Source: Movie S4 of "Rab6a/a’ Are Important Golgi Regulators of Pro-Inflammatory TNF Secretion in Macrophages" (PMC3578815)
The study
The authors use the mouse macrophage line RAW 264.7, activated with lipopolysaccharide (LPS) to make the cytokine TNF, and examine the small GTPase Rab6 and the golgin p230 at the Golgi complex and trans-Golgi network (TGN).

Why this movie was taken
It is the LPS-treated member of a live-imaging set; a matching movie shows cells without LPS. Cells co-express Rab6a–GFP and p230–mCherry (the GRIP domain of p230, which binds TGN membranes) and had 2 h of LPS before recording. Widefield deconvolution microscope, 60× oil objective, 37°C. Three panels show the same field: two single channels in inverted grey (dark = more signal) and a colour merge at right (green and red, yellow where both overlap). Panels are unlabelled; probably left is Rab6a–GFP (green) and middle is p230–mCherry (red). The caption gives 5 min at 0.5 s intervals, but the file has 200 frames, so the time per frame is unsure. No clock or scale bar is visible.

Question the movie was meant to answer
In LPS-treated macrophages, where are the two labels relative to each other, and how do the labelled structures change over time?

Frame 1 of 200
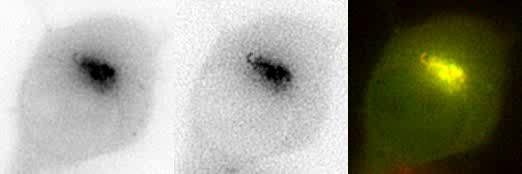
This LPS-activated macrophage keeps its Golgi complex as one compact cluster, the station that newly made TNF must cross on its way to the surface. From other work, transmembrane TNF precursor moves through the Golgi stack to the TGN, where tubular and vesicular carriers bud and travel along microtubules toward recycling endosomes and the plasma membrane. Rab6, when GTP-bound, sits on Golgi and TGN membranes and recruits motors and tethers. Golgins such as p230 are anchored by a GRIP domain that binds the small GTPase Arl1. The p230 reporter here is that GRIP domain, so it marks TGN membrane rather than full-length golgin activity.

After 2 h of LPS, Rab6a–GFP and p230–mCherry overlap across most of the cluster, though widefield blur could merge neighbouring cisternae and TGN. Both labels also give a cytosolic haze, clearer for Rab6a, consistent with an unbound, GDI-held pool plus overexpression. At one end, a thin hooked process extends from the cluster, relatively richer in p230 than Rab6a; it is probably a TGN tubule, perhaps a forming carrier. A few faint Rab6a spots lie toward the cell periphery. One frame cannot show whether the hook detaches, retracts or stays, nor whether LPS caused it.

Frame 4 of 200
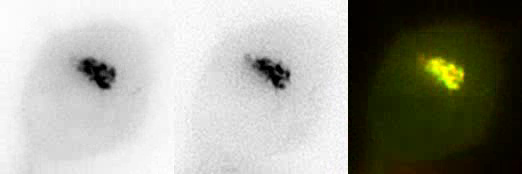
The Golgi keeps its position and overall extent, but it now resolves into a lobed ribbon with gaps between lobes. The cell edge blurs as the Golgi sharpens, so the focal plane probably moved and the membranes need not have remodelled. The halo around the Golgi shrinks with this shift, so part of the haze I called cytosolic was out-of-focus Golgi light.

Rab6a and p230 still share most lobes, yet Rab6a dominates along some margins and p230 in patches within the cluster. This fits Rab6a spanning Golgi and TGN membranes while the GRIP domain stays on Arl1-positive TGN, though a small offset between channels could mimic it.

The p230-richer hook loses its curl and becomes a faint stub. It may be retracting, but loss of focus explains this equally well, and no detached piece is seen. A short, faint Rab6a streak without clear p230 lies between the Golgi and the cell edge, where a Rab6a speck already showed in frames 1 to 3. It has made no clear net movement, so it is as likely a tethered vesicle or endosome as a travelling carrier.

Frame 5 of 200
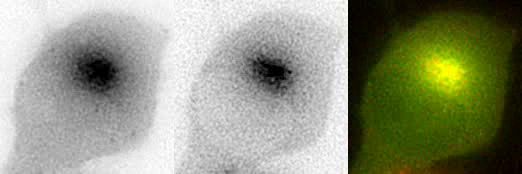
The Golgi complex stays in the same juxtanuclear-type cluster. Its lobes now merge into a soft mass inside a broad halo while the cell margin sharpens, so focus has probably moved toward another level of the cell, perhaps the adherent base. Real Golgi dispersal would leave scattered ministacks and, in other work, takes minutes. The angular corners and drawn-out side of the cell likewise need not be new protrusions.

Rab6a fills the cytoplasm right up to the now-sharp margin, far from the Golgi glow, which supports the soluble, GDI-bound pool suggested at the start, though overexpression probably enlarges it. p230 gives a weaker haze and a tighter core, as expected if its GRIP domain is mostly held on TGN membrane. The two labels still share that core.

A few faint Rab6a specks lie near the margin, barely above noise. The p230-rich stub and Rab6a streak cannot be made out, and loss of focus could hide both, so neither retraction nor carrier release is shown.

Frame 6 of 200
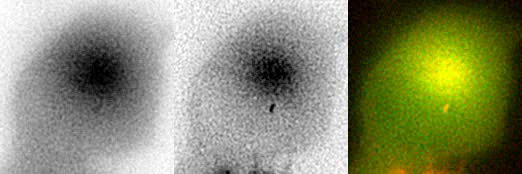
A short, p230-rich rod now lies just outside the Golgi, on the side facing the broad cell body, with at most a trace of Rab6a. It is probably a membrane element carrying the GRIP domain, perhaps a TGN-derived tubular carrier. An mCherry aggregate or lysosome would look similar, since mCherry resists acid that dims GFP.

The rod is sharp while both the Golgi and the cell margin blur further, so it sits at a different height from the main Golgi mass. Focus has probably moved again and brought it into view, so its sudden appearance does not show budding. It lies on the opposite side of the Golgi from the earlier p230-rich hook, and nothing links the two. More p230-rich patches come up at the edge of the field, perhaps in a neighbouring cell, which also fits a focus change.

The Golgi keeps its position, and its wider Rab6a and p230 halo is best read as defocus rather than release of either protein into the cytosol.

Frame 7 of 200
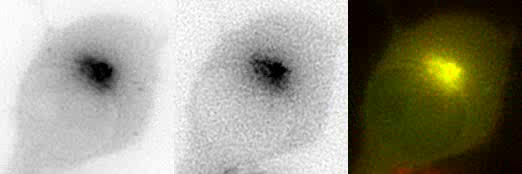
The Golgi returns as a compact, lobed cluster in the same place, with Rab6a and p230 both concentrated in it again. Recovery in a single frame supports the defocus reading: the membranes were never dispersed, and neither protein was shed into the cytosol. Rab6a fills the cluster rather smoothly, while p230 forms a patchier network with gaps in the lobe that extends from the dense core. This fits a GRIP domain confined to TGN subdomains within a wider Rab6a territory, though the noisier p230 channel could exaggerate the patchiness.

A broad, rounded region beside the Golgi holds less of both labels and is probably the nucleus, which would make this Golgi juxtanuclear.

The p230-rich rod is gone. It lay at another height, so it has probably dropped out of focus, but rapid transport cannot be excluded. Small Rab6a specks without clear p230 partners are visible near the cell margin, one of them where the earlier Rab6a streak lay. That one has survived the defocus without travelling, which favours a tethered vesicle or endosome over a carrier in transit.

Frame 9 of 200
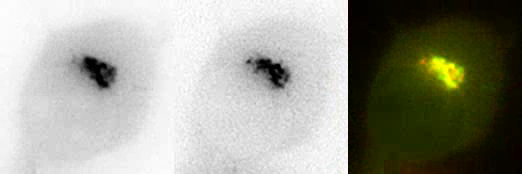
The Golgi keeps its place and extent as its membranes resolve into lobes and gaps, while the cell margin softens and the halo shrinks, so focus has probably come back to the Golgi level. Rab6a is now as lumpy as p230, so the smooth Rab6a territory I described earlier was largely blur.

The two labels still share most lobes. In the lobe farther from the p230-rich tip, a p230-rich patch stays within a Rab6a-poor gap, while Rab6a dominates along several outer margins. These differences point in several directions, so a single channel offset explains them less well. They fit Arl1-positive TGN subdomains lying beside Rab6a-richer Golgi membrane.

A p230-rich spot with only faint Rab6a sits at the Golgi tip, perhaps the earlier hook or stub seen again. A thin p230 bridge to the cluster then becomes broken and the spot barely shifts. This could be a thinning tubule neck, but the focus change prevents calling it carrier release. The peripheral Rab6a specks fade without a traceable path.

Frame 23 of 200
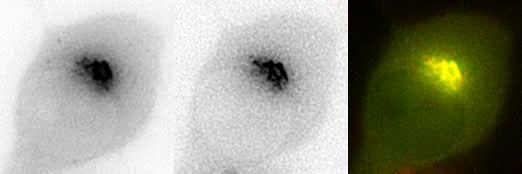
The Golgi holds its juxtanuclear position while its p230-rich end changes shape repeatedly, from a short fork to a single prong, a loop-like fold and now fine, uneven strands. This end remains relatively p230-rich throughout, so it is probably a lasting TGN subdomain with short tubules. Motors pulling on membrane could reshape it, but continuing focus shifts could also bring different tubules into view. The p230 spot whose bridge looked broken is followed by prongs joined to the Golgi, so that break gives no support for carrier release. A faint p230 strand also shows off the opposite pole, on the cell-body side, in frames 10 to 12, clearest in frame 11, and then fades. Tubules are therefore probably not confined to one end.

Rab6a also reaches into the p230-rich end, and both labels still share most of the dense core, where membrane curves around a recurring gap. Rab6a-richer margins seen earlier now blend into the shared signal as the Golgi halo widens, so the labels have not necessarily converged.

A Rab6a speck without clear p230 lies near the cell margin, possibly a post-Golgi carrier, but no path links it to the Golgi.

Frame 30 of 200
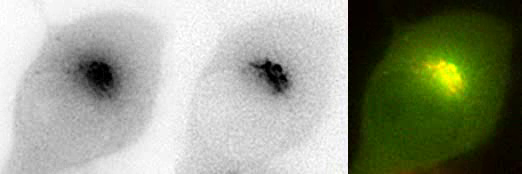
The Golgi keeps a tubule attached at its p230-rich end through this interval. p230 gathers from strands into one curved tubule that stays joined to the cluster while its bend shifts slightly. A second, short p230 prong rises beside it and is gone almost at once. It may have been a brief tubule that retracted or left the focal plane, and no separated piece follows.

Rab6a also labels the tubule base and part of its length when both channels are sharp, and both labels trace the same ring of membrane around the core gap. In the current frame Rab6a blurs into a halo while p230 stays crisp, so the channels are not always focused alike. The tubule's p230-rich look, which I took for a lasting TGN subdomain, may therefore be partly a focus mismatch.

The Rab6a speck near the cell margin only jitters in place, so it is probably a tethered vesicle or endosome rather than a carrier in rapid transit.

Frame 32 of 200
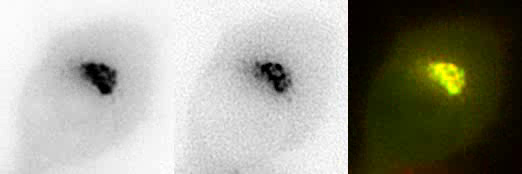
The Golgi complex stays assembled and juxtanuclear, with Rab6a and p230 returning to the same ring of membrane around the core gap after both blur for one frame. The cell margin softens as the ring sharpens, so focus again explains the apparent spread and recovery.

With both labels now sharp, Rab6a is relatively richer along the Golgi side away from the tubule and at the opposite tip. p230 still marks a faint strand along that side, so this probably reflects unequal shares of the two proteins on neighbouring membranes, although a channel offset could exaggerate it.

The attached p230 tubule is replaced by a soft, spotty patch. It may have retracted or left the focal plane; no detachment is visible. A short p230-rich rod appears only while the Golgi is blurred, in the same place, facing the cell body, as the rod seen in frame 6. It is therefore probably one long-lived structure parked at another height, such as an endosome, lysosome or aggregate, rather than a carrier that budded at either moment.

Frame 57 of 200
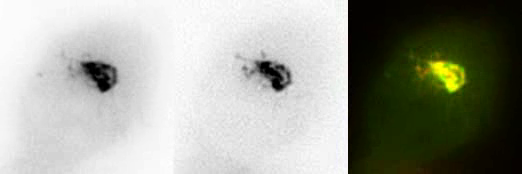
The Golgi extends and then withdraws its longest tubules yet. From frame 33, one curved tubule leaves the p230-rich end toward the cell margin, and another leaves the opposite pole into the cell body. The tip of the first advances until frame 36, when it reaches out by most of the Golgi's length, then draws back by over a third within two frames and is a stub by frame 45. The second is about as long as the Golgi in frame 34, then shortens from its free end by about a quarter through frame 47 while keeping its path; after that only a short, faint strand remains. Advance and withdrawal along a fixed curve fit motors pulling TGN membrane along microtubules and then letting go, though a tip tilting out of focus could add to the shortening. p230 marks both clearly and Rab6a more faintly.

Meanwhile the p230-rich fork becomes beaded, ending as spots, one still on a faint thread. This could precede fission, but no p230 spot is seen travelling away. In the main Golgi, both labels share a curved ribbon around the gap.

A Rab6a speck without p230 emerges beyond the fork around frame 49, moves slowly outward until about frame 55 and then stalls short of the cell margin. It is probably a post-Golgi carrier, but its budding is unseen.

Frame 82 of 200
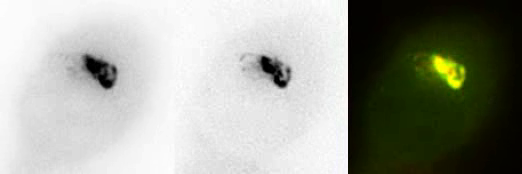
The Golgi keeps reshaping its tubules while a carrier-like p230 speck makes a directed run far from it. The speck, with no more than a trace of Rab6a, becomes detectable beyond the Golgi around frame 69, steps outward through frame 71 and then parks near the cell margin until frame 79 before fading. A run that ends in a long stop suggests motor transport followed by tethering; its origin is unseen. The Rab6a speck seen earlier stays parked, steps outward once more in frame 60 and is then lost.

The beaded p230 fork does not break into departing spots. Through frame 74 it persists as a branched tubule on a short stalk, so the beading I raised as a possible prelude to fission was more likely a reversible change or uneven focus. Rab6a follows the stalk and its branched tip, clearly by frame 74, which strengthens the case for shared TGN-derived membrane. The fork then fades, and p230 now marks a thin arch with little Rab6a. The tubule may have bent along a microtubule, or another one may have come into focus.

In the main Golgi, both labels keep tracing lobes and a curved arm around the gap as its outline shifts. The outer arm is at most slightly richer in Rab6a, a difference small enough for a channel offset to matter.

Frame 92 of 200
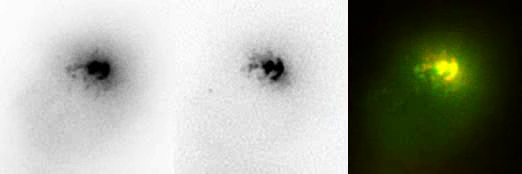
The Golgi now presents a core with several short tubules radiating from it, in place of the ribbon and ring. The ribbon barely changes through frame 85. The outer arm of the ring then fades between frames 87 and 90 while fine processes become clear around the core. Because the cell margin softens and the Rab6a halo broadens as these processes sharpen, the focal plane has probably moved to a tubule-bearing level of the Golgi; real ribbon compaction or tilting could contribute.

The p230 arch gives way to branched processes, some still joined to the core. Rab6a labels the main one clearly and is relatively richer at its far tip, while p230 is stronger nearer the core and in neighbouring patches. This end is therefore not uniformly p230-rich, as I had suggested; its membranes probably carry varying shares of both proteins.

A second p230 speck without clear Rab6a appears far from the Golgi in frame 90 and steps outward in each of frames 91 and 92, along a route close to where the earlier speck ran and parked. Three steps in one direction suggest a carrier or endosome on a microtubule track; its origin is unseen.

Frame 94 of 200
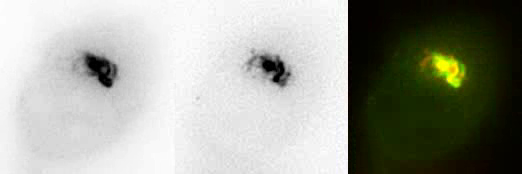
The macrophage shows directed transport of the p230 speck. Having stepped outward in frames 90 to 92, it reappears in frame 94 farther along the same course, close to the cell margin, while the Golgi does not shift that way. A carrier or endosome moving along a microtubule would explain this; p230 blurs in frame 93, so that one step is inferred. The speck has no clear Rab6a on the way, but in frame 94 it coincides with a faint Rab6a patch at the margin. It may carry a little Rab6a, or it may have reached a Rab6a-bearing structure there. Its origin remains unseen.

The Golgi regains its ribbon, with the curved arm and gap showing in both labels. The outer arm's earlier fading was therefore probably loss of focus rather than compaction. Rab6a is relatively richer at the end opposite the tubules and along the outer edge. The tubules keep a p230-marked arch, but the Rab6a process seen clearly in frame 93 fades. In that frame Rab6a is sharp while p230 is blurred, so differences between labels must be judged when both are sharp.

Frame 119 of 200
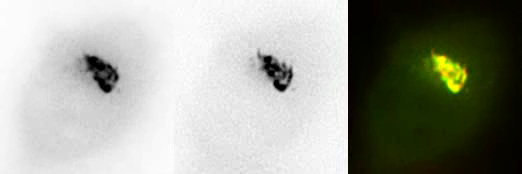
The Golgi trades its p230 arch for a slender tubule that lasts. The arch shrinks to a short, apparently separate piece by frame 102, carrying some Rab6a too, but a faint process occupies the same place in frame 107 and then fades there, so carrier release is not shown. From frame 107, a p230 prong stays joined to the neighbouring tip, bending only slightly; microtubule-bound motors probably hold it out. Rab6a labels it more weakly.

Both labels share the ring around the gap. In p230 its side opens after frame 107, leaving the outer arm with a free end, while the core breaks into lobes. The ribbon may be remodelling, but the softening cell margin suggests that focus also drifted.

The outward-moving p230 speck is seen once more in frame 95, almost stopped at the cell margin, and is gone by frame 96. The faint Rab6a patch there outlasts it, so the speck may have docked at an existing structure, lost its GRIP domain or dropped out of focus. A small spot with both labels now lies just off the opposite pole, possibly a post-Golgi carrier; it holds its place from frame 117, and its budding was not seen.

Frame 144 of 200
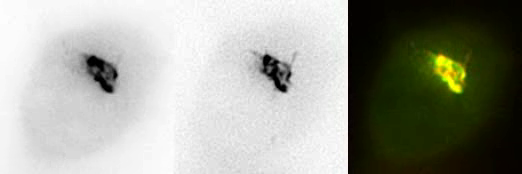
The Golgi's outer arm sends up a tubule whose outer part separates to the eye and then rejoins. A faint p230 tubule, weakly Rab6a-positive, stands up by frame 126. In frames 130 to 135 a short p230 piece lies well beyond a clear gap and bends aside. By frame 136 a tubule rises from the arm again toward the piece, the two line up in frames 138 and 139, and by frame 140 they look joined. Sharpness hardly changes meanwhile, so whole-cell defocus does not explain the gap. Fission followed by fusion would fit, but one tubule arching out of the focal plane at its middle fits equally well.

The p230 prong I called lasting shortens to a stub by frame 127, while a faint p230 speck lies just beyond it and slightly farther out in frames 123 to 125, possibly its shed tip. By frame 144 a finer strand runs from that end, with Rab6a reaching farther out than p230.

The p230 core opens a second gap as the outer arm separates from the narrowing opposite pole, suggesting ribbon remodelling, though focus may contribute.

Beyond that pole, a speck carrying both Rab6a and p230 hovers in frames 134 to 141. p230 then streaks outward in frame 142 and sits near the cell margin by frame 143, with faint Rab6a again in frame 144. It is probably one carrier making a fast microtubule run; its origin is unseen.

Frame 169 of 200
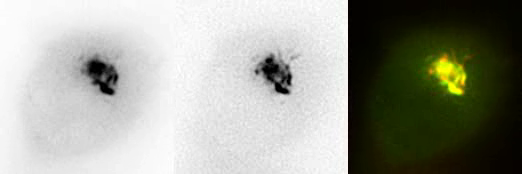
The Golgi's outer-arm tubule again goes through a sequence that could lead to fission. It stays nearly straight through frame 157, when p230 runs unbroken into the arm and Rab6a follows weakly. It then kinks by frame 161, and its outer part looks nearly separate by frame 165. In frame 169 a short, forked p230 piece lies beyond a faint gap. Motor tension on a thinning neck could do this, but the piece has not travelled away, and earlier breaks like this proved reversible or focus-dependent.

At the opposite end, the fine strands are lost by frame 152. A p230-rich bud appears on that flank by frame 161 and becomes a spot just off the core, so far without departing.

The p230 core becomes broader and lumpier while Rab6a thickens and the cell margin softens, so both remodelling and focus may contribute. The arm and narrow pole meet again around frame 157, so the separation I described was not lasting.

The carrier that ran outward beyond the narrow pole stops near the cell margin, barely advancing in frames 144 to 147. Both labels still mark it before p230 fades; Rab6a lingers there until about frame 151. It was probably tethered close to the plasma membrane, although fusion is not shown.

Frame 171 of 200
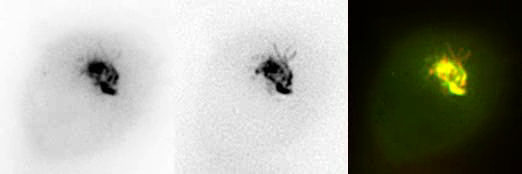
The Golgi now holds out a small fan of p230-marked tubules, and the piece that looked nearly severed from the outer arm is probably still attached. That piece condenses into a short rod beyond its gap in frame 170, but by frame 171 its inner end approaches the arm's tip through a faint p230 bridge, which weakens the case for fission. A second thin tubule, barely visible in frame 169, becomes longer and straighter, and a shorter one appears between the two. Motors pulling several TGN tubules along separate microtubules would give this fan, though a small focus change could have revealed tubules already there. Rab6a follows them only weakly.

On the opposite flank, the p230 spot that looked just off the core is joined to it by a neck in frame 171, so it has not budded away.

A Rab6a speck without clear p230 appears near the cell margin in frame 170 and lies slightly farther out in frame 171. It may be a carrier, but the step is small and could be jitter.

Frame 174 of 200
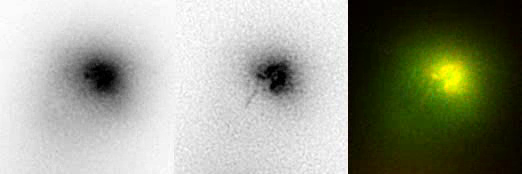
The Golgi sends TGN tubules out at several heights, and a long, thin one now shows on the side facing the broad cell body, opposite the fan. p230 marks it faintly in frame 173 and more clearly, and apparently longer, in frame 174, with no clear Rab6a. It stays sharp while the Golgi blurs, so it probably lies at another level, stretched along a microtubule. Focus could have revealed it already formed, so growth is not shown, and its link to the Golgi is blurred.

The fan vanishes in frame 172, when the cell margin sharpens and both labels shrink to a slanted, narrow ribbon. p230 stubs return in the same place in frame 173, so the fan was probably out of focus rather than retracted or released. The Golgi's swing from ribbon to curved cluster to round haze is too fast and reversible for true remodelling.

Rab6a blurs more than p230 by frame 174, so the new tubule's lack of Rab6a cannot be trusted. The Rab6a speck near the margin is lost, leaving its outward step unconfirmed.

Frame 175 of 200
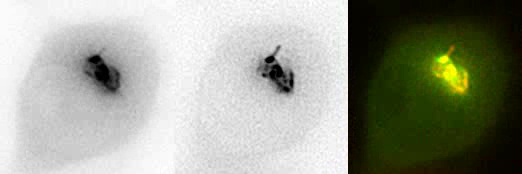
The Golgi returns as a slanted, lobed ribbon, much like the one in frame 172, so its round haze in frame 174 was defocus rather than collapse. A single p230 tubule now projects from the ribbon's end toward the nearer cell margin, beside a compact lobe dense in both labels. Rab6a marks the tubule only weakly. It is probably TGN membrane held out by microtubule motors, but its appearance in one frame alongside a focus change does not show growth.

The long tubule toward the cell body vanishes, and no detached piece is seen, so it has probably left the focal plane.

Rab6a is relatively richer on one side of the compact lobe, while p230 is richer along the outer edge at the opposite pole. I earlier called that pole and edge Rab6a-rich, so that bias is not fixed; domains may exchange or differ with height, although slight Rab6a blur or a channel offset could contribute.

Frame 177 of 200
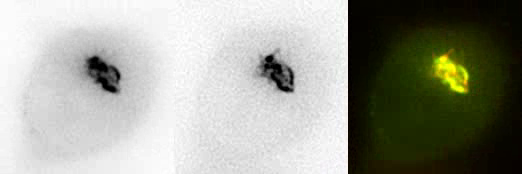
The Golgi keeps its p230 tubule attached to the compact lobe for three frames, so it is more than a one-frame appearance, but the tubule thins, tilts slightly outward and is fainter and shorter by frame 177. Rab6a stays weak along it. It may be retracting, but the softening cell margin suggests focus has also moved, and no detached piece is seen. A fainter p230 prong appears on the lobe's other side.

Both labels now trace the outer arm and the gap again, sharply enough to compare. Rab6a is relatively richer along the arm's upper curve, while p230 dominates a short segment nearer the opposite pole, which holds its place through all three frames. Most of that pole is now shared, so the wider p230 bias I described in frame 175 was probably partly Rab6a blur; the remaining segment is a better candidate for a TGN subdomain.

Faint Rab6a specks appear near the far cell margin, without a traceable path.

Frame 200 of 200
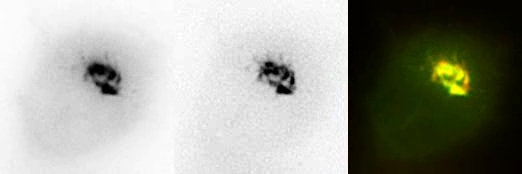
The Golgi ends with several fine TGN tubules still around a lobed core. A long p230 strand lies in the cell body from frame 179, farther out along the line of the strand seen in frame 174, and may be the same tubule grown longer. Its outer tip advances a little farther through frame 184, draws back by frame 188 and the strand fades by about frame 196. Movement back and forth along one course suits a tubule on a microtubule better than a departing carrier. Its link to the Golgi is unseen. Rab6a traces it faintly around frames 180 to 187.

Thin p230 strands, clearest around frames 189–192, fan toward the nearer margin and then look shorter. A p230 bulb stays on a neck at the flank. In frame 191 a small spot with both labels lies just off this bulb, and by frame 193 it has stepped clearly outward, then stays nearly still to the end. Focus is steady meanwhile, so this is the best candidate here for a carrier leaving the Golgi, although no connecting neck was seen to break.

The ring opens into lobes and gaps as the opposite pole becomes a dense wedge from frame 181 onward. This persistence favours remodelling or tilting over brief defocus. Both labels fill the wedge, while the outer arm is modestly p230-rich, supporting a lasting TGN subdomain. LPS dependence still requires comparison with untreated cells.

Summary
The Golgi of this LPS-activated macrophage stayed one compact, probably juxtanuclear cluster while its margins extended and withdrew tubules and a few carrier-like specks ran outward. From other work, TNF precursor crosses the Golgi and leaves the TGN in carriers; no cargo is labelled here. Rab6a and the p230 GRIP domain share most Golgi membrane, and a diffuse Rab6a pool fills the cytoplasm. Each frame is displayed relative to its own brightest membrane, so brightness cannot be compared over time.

Times are uncertain: frame 200 is about 100 s at 0.5 s per frame, or 5 min if the file spans the full recording.

A p230-marked hook (frame 1) gave way to prongs and a curved tubule (frames 9–30), long tubules at both poles (frames 33–47), an arch (frame 82), outer-arm tubules (frames 126–171) and a long cell-body strand (frames 179–196). Motors on microtubules probably hold these out. The ring of membrane around a gap opened into lobes and a dense wedge (frames 181–200), suggesting remodelling or tilting. Focus shifts explain the abrupt spreading and recovery. Specks moved outward in frames 49–60, 69–71, 90–95 and 141–143, and several then parked. A two-label spot stepping off a bulb (frames 191–193) is the closest to carrier release; no neck was seen to break.

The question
Rab6a and p230 overlap across most of the Golgi throughout, with pixel correlation there of about 0.9. Overlap is incomplete: many tubules look p230-rich with weaker Rab6a (frames 1, 36, 169), yet Rab6a follows a fork's stalk and tip in frame 74 and dominates some Golgi margins. Widefield blur and unequal channel focus limit fine comparison.

Over time the Golgi body stays in place while tubules lengthen, bend and shorten within a few to tens of frames; the clearest tip advance and withdrawal is in frames 33–47. Fission is not secured. The paper's matching cell without LPS also extends p230-rich, weakly Rab6a-positive tubules (for example its frames 56–64), and a detached-looking piece follows by its frame 68. LPS is therefore not needed for such tubules; whether it makes them more frequent needs counts across many cells.

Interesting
1. An outer-arm tubule piece lies apart from its base in frames 130–137, then lines up and looks joined by frame 140; another nearly parts in frames 165–171. Necks may thin or break reversibly. In HeLa cells Rab6 with myosin II and KIF20A drives fission, and blocking either motor leaves long Golgi-attached tubules (PMC5665954). Confidence is low to moderate because an arching tubule could mimic a gap. Fast volumetric imaging with labelled TNF, with or without myosin II inhibition, would test it.

2. The outer arm holds nearly equal shares of both labels for most of the movie and becomes modestly p230-rich late (frames 181–200). Rab6 and Arl1 domains may shift along one membrane. Confidence is low, since the change is small and tilt or a different cisterna could produce it. Bead-registered two-colour super-resolution with swapped fluorophores would test it.

3. Outward-moving specks differ in label: Rab6a alone (frames 49–60), p230 with little Rab6a (69–71, 90–95) and both together (134–147). They could be separate carrier classes, endosomes or stages of one carrier losing a coat. Confidence is moderate for movement, low for identity. Tracking with TNF and Rab11 or lysosome markers, with and without nocodazole, would help.

